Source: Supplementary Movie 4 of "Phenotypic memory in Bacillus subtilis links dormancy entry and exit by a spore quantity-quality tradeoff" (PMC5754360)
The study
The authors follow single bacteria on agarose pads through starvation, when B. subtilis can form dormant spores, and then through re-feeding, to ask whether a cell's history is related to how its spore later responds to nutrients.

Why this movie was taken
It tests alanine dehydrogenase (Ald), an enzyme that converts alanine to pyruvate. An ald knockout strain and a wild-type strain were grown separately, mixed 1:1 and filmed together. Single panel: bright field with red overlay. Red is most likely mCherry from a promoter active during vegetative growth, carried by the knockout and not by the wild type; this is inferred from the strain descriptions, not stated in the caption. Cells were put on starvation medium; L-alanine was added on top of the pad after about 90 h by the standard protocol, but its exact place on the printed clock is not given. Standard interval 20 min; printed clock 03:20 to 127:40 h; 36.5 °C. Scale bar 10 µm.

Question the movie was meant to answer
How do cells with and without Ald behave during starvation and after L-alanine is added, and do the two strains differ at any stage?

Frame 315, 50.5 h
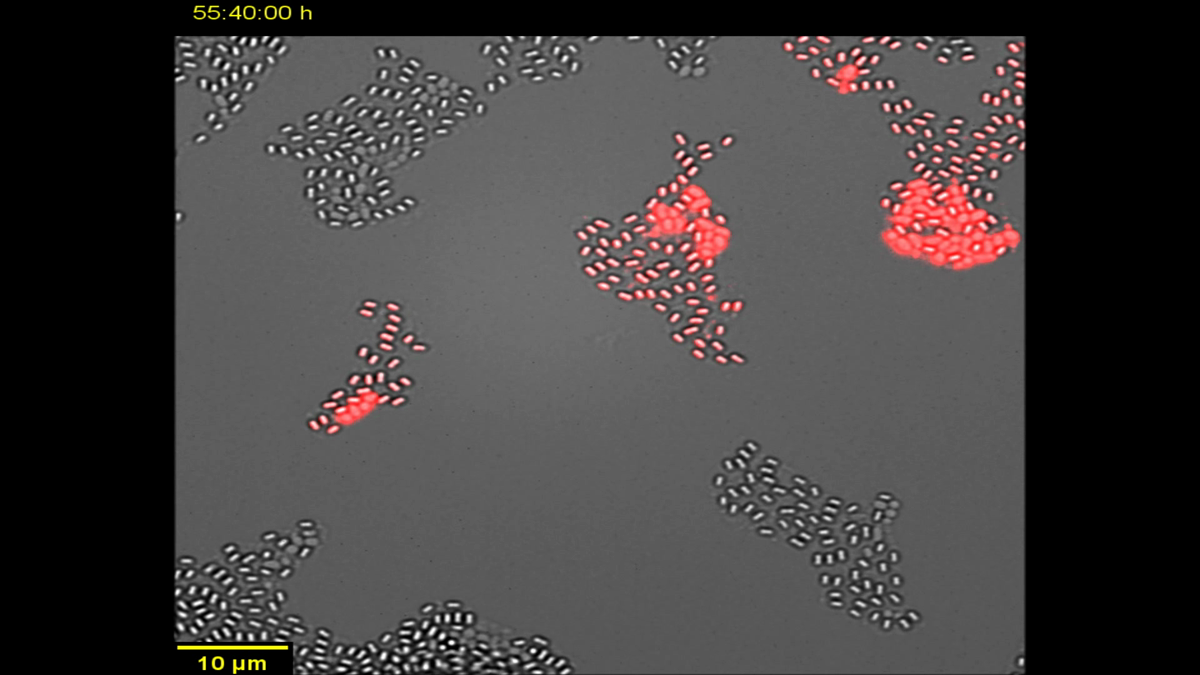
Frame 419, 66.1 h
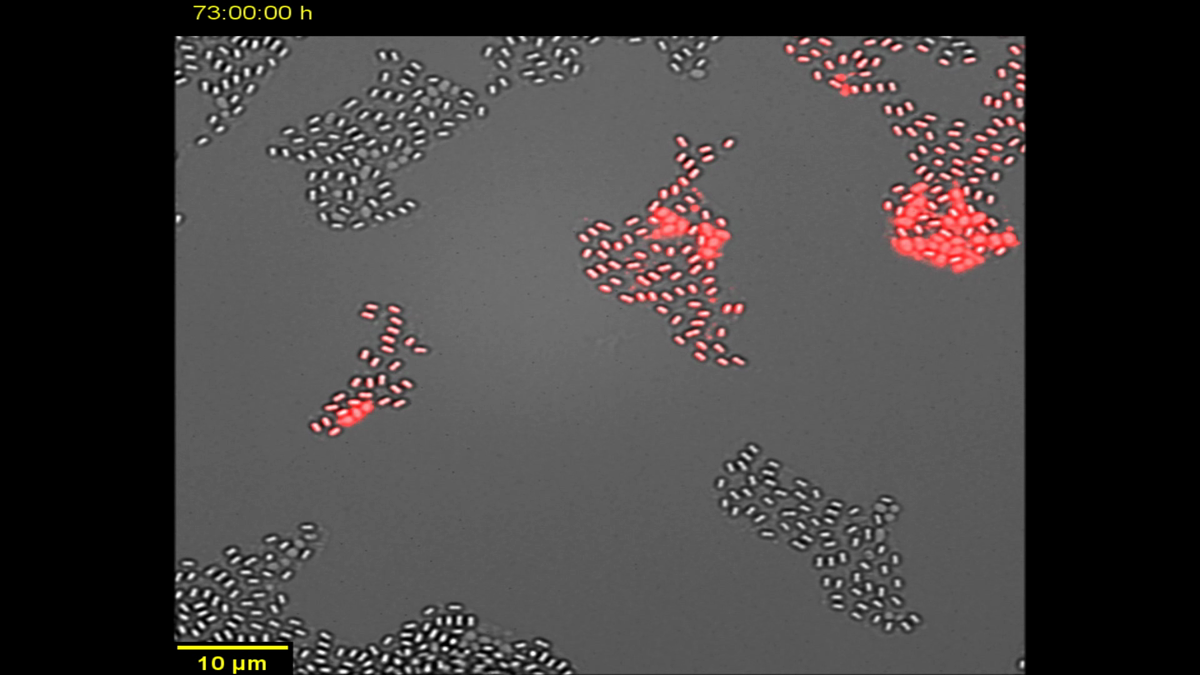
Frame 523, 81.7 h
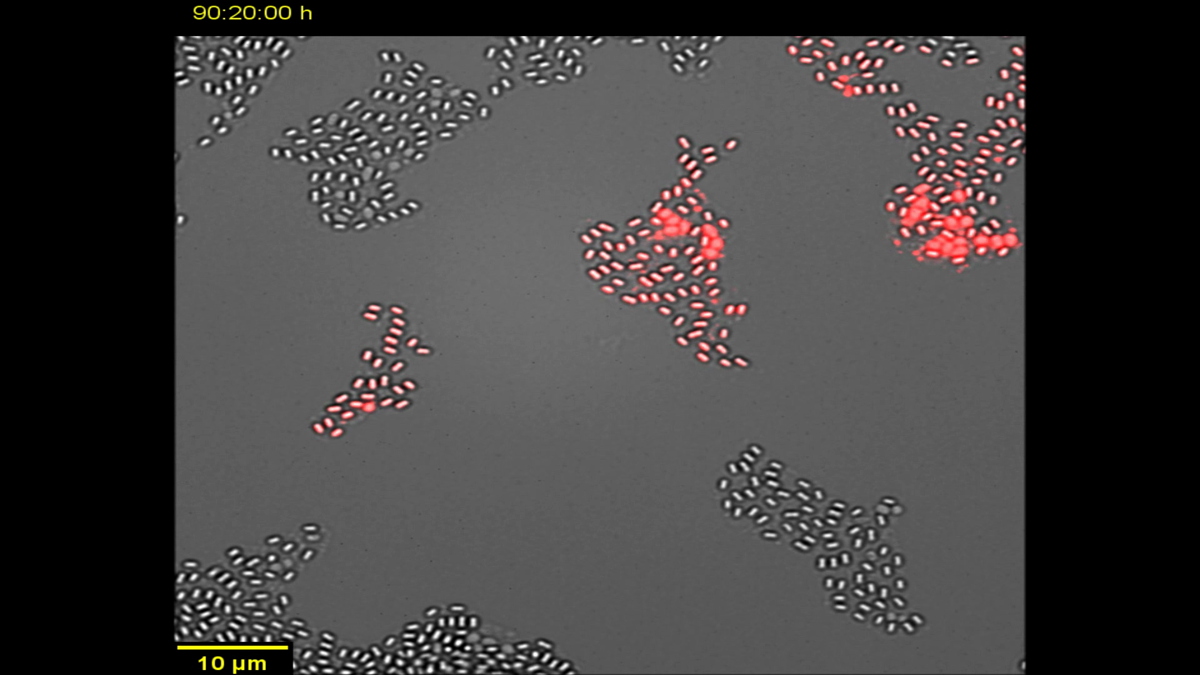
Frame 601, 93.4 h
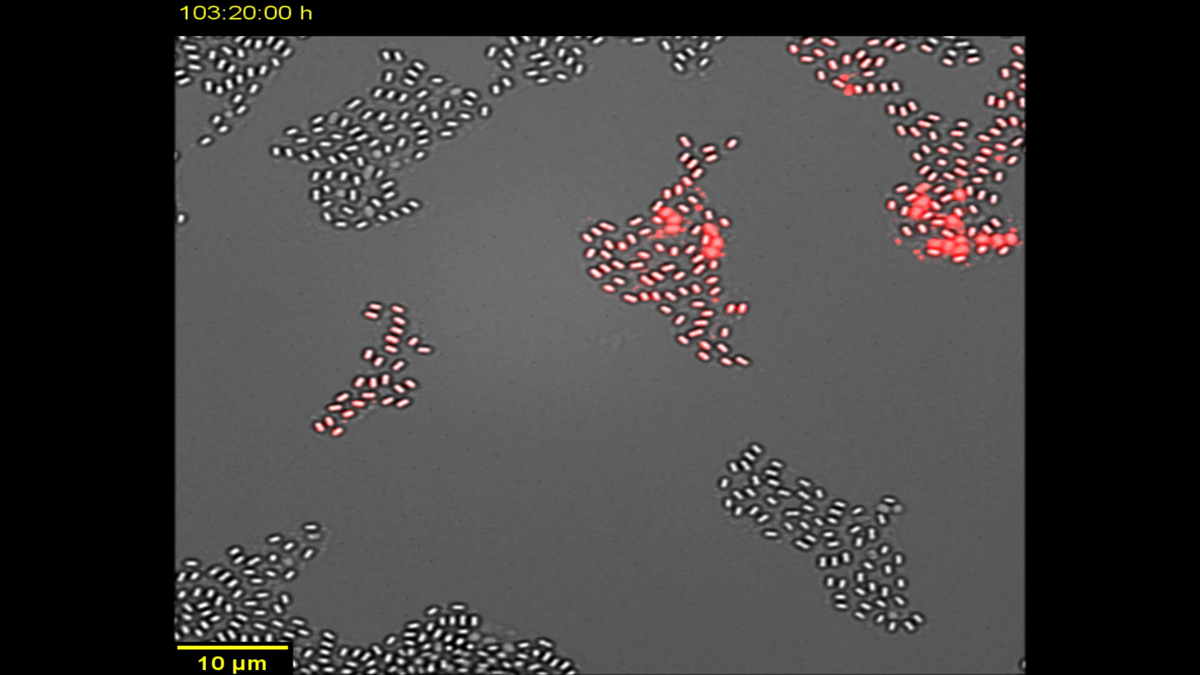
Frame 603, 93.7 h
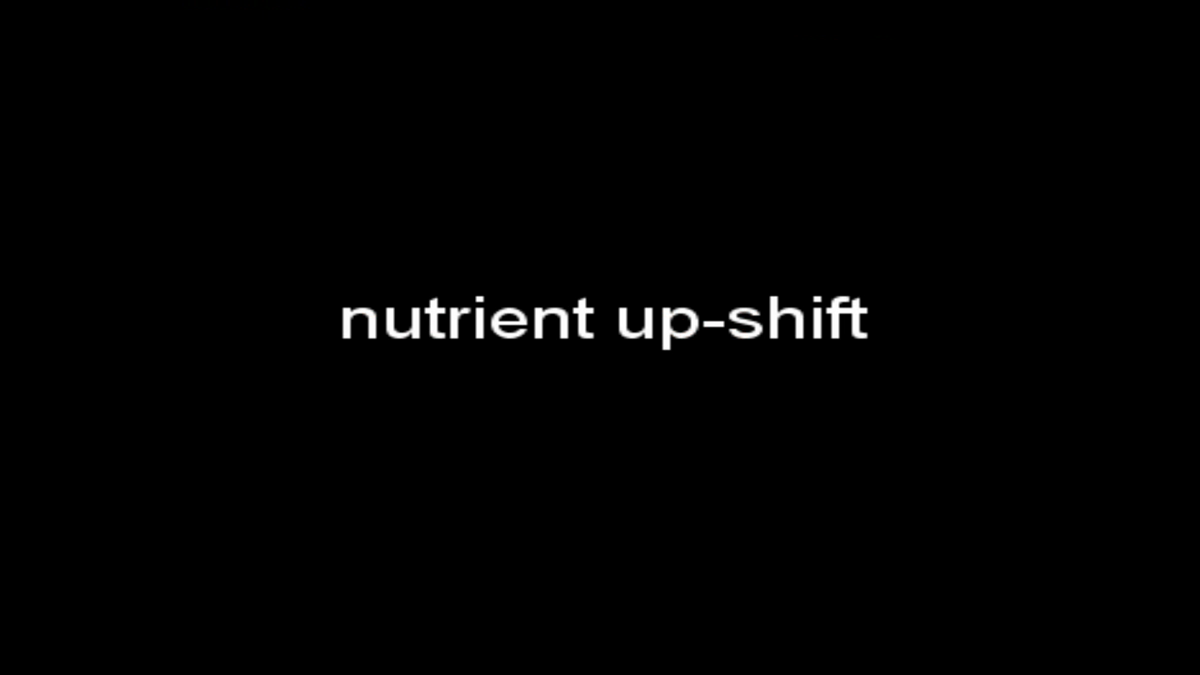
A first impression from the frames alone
Late-released spores keep visibly more packaged vegetative mCherry than early-released neighbours, for the rest of the movie. Seen: two adjacent mCherry-rich mother cells are still intact at 46:40 and have become two spores by about 50:40. This pair stays clearly redder than nearby spores through dormancy and to 127:40, while many spores in the upper-right neck, released by about 31-43 h, are much paler. Note 3 showed mother-cell mCherry rising with time. Inference: a spore may inherit a dose of vegetative protein set by when it formed, so sporulation date would be written into its cargo. That offers a physical route for history to affect revival, and in wild type the same could hold for Ald. Alternatives are mother-cell envelope still clinging to the two spores, or a lineage difference in promoter output. Only two spores show it strikingly.

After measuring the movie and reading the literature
Late-formed spores tend to carry more red protein
In one field of ald-knockout bacteria, spores that formed late in starvation showed on average more of a red protein from a growth-phase promoter than spores that formed early, and the difference lasted through dormancy and germination; why is untested.

What could not be tested comes first. The file is a processed overlay, not raw fluorescence; the mother cells are mostly at the display ceiling; and nothing marks the spore envelope. The trend below is seen; its cause is inferred.

The reader's two red spores are real. Their forespores brighten at about 31-33 h and they are freed at about 45-49 h. Because red is cut off where the spore is bright, I measured red in the dark pixels around each spore. Wild-type regions read zero. The pair rank 2nd and 3rd of 150 dormant knockout spores and are the top two of 50 central spores after germination.

They are the extreme of a broader, overlapping trend. Late-formed spores, not yet bright at 20-22 h (36), read 52 against 33 for early ones (112). The order is the same in 3 of 3 families, though the left has only 4 late spores. It remains without the pair. Formation time matters more than release time: in 4 of 4 release-matched bins late-formed spores are redder, while release has only a borderline relation within each class.

Some measurements go the other way. Among the 66 germinated spores with unclipped cores, whole-spore red fell weakly with formation time (rho -0.26). That subset excludes the reddest spores, and with all 127 classified germinated spores the late class is redder, but the conflict should be settled on raw data. In the left family the difference after germination is not significant. Late spores also look smaller, which could inflate an edge measure; size was not matched.

Debris and bleaching are weaker rivals: the trend holds with dark surroundings and in isolated spores, and early spores do not fade relative to late ones. A tight envelope and sub-lineage differences are not excluded.

The trend repeats in the one other movie I opened with this reporter, Movie 1, one ald+ colony: 65 'late' spores are about twice as red as 35 'early' ones. Movie 6 gives the opposite for Ald-mCherry, as published, so the approach can find the reverse.

The likely cause, about 60%, is that stable mCherry builds up as growth slows and each spore encloses the current level. The source paper already owns carry-over and plots it by sporulation time for PrapA and Ald; its figure for this movie does not plot red. What is left is the PtrpE* case. The reader's Ald extension has the wrong sign, and no effect on revival is shown.

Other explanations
1. Envelope or mother-cell debris on late spores (about 15% as main cause). For: debris is present and dormant rims are red. Against: holds with surrounding red <2 (29.3, n=73, vs 45.7, n=15, p=9e-5) and with at most two neighbours (31.7, n=101, vs 52.8, n=32). After germination red peaks at the core, but central values are clipped, so a tight envelope is not excluded.
2. Measurement bias from smaller, differently refractile late spores (about 10%). For: bright area 32.5 vs 37 px. Against: whole-spore, core and clipped-pixel measures after germination are also late-high (54.8 vs 41.6; 83.0 vs 68.5; 15 vs 5). Not tested by size matching.
3. Display clipping. A real bias; the subset that excludes clipped spores gives the opposite weak trend.
4. Sub-lineage or position. Late spores cluster, lineages were not traced, and agreement among three families does not exclude this. It may contribute, especially to the adjacent pair (about 20%).
5. Bleaching or decay of older spores (about 5%). Early spores released before 23 h (n=21) read 45.9, 50.5, 54.3, 52.7, 45.7 across frames 260-590; late spores (n=19) 68.4, 67.8, 77.2, 72.3, 67.7. Loss before release was not measured.
6. Forespore synthesis, maturation or pH changing brightness per molecule (about 10%). PMC2994887 shows mCherry dimming mid-sporulation and recovering late. Not separated from amount.
The percentages are judgements and overlap.

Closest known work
Nearest: PMC5754360 (the source; passages and Figs 1, 5, 8 opened). Same: carry-over of progenitor protein, spore fluorescence depending on sporulation time, late-high for PrapA-mCherry, early-high for Ald-mCherry. Different: PtrpE*-mCherry by formation time is not plotted in what I read; that is all that is left as new. PMC7784978 (opened, passages): same group, PrapA-mCherry separates early from late spores; Ald-mCherry in spores correlates with revival; no PtrpE* result in those passages. PMC2994887 (opened, passages): stage-specific mCherry brightness, not dose by formation date. PMC7352945 (abstract only): kinA-induced sporulation and bulk spore proteome.

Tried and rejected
The first forward alignments after re-feeding were wrong and were discarded. The unclipped-core test gave no trend with release (rho -0.10, n=66) and a weak negative trend with formation time (whole-spore rho -0.26, p=0.04). I replaced it because it selects against the reddest spores, but it remains a result against the reading. Release time as governing variable: not preferred over formation time. Spore 118 (reddest, right family) reads 15.6 after re-feeding; probably neighbour glow or a tracking error (inference). Movie 1 frames 501-531 have uncertain alignment, so I rely on 533; the frame-535 values in a check are false-colour labels and were discarded. Not run, for lack of calls: size-matched, lineage-matched and mother-to-spore comparisons.

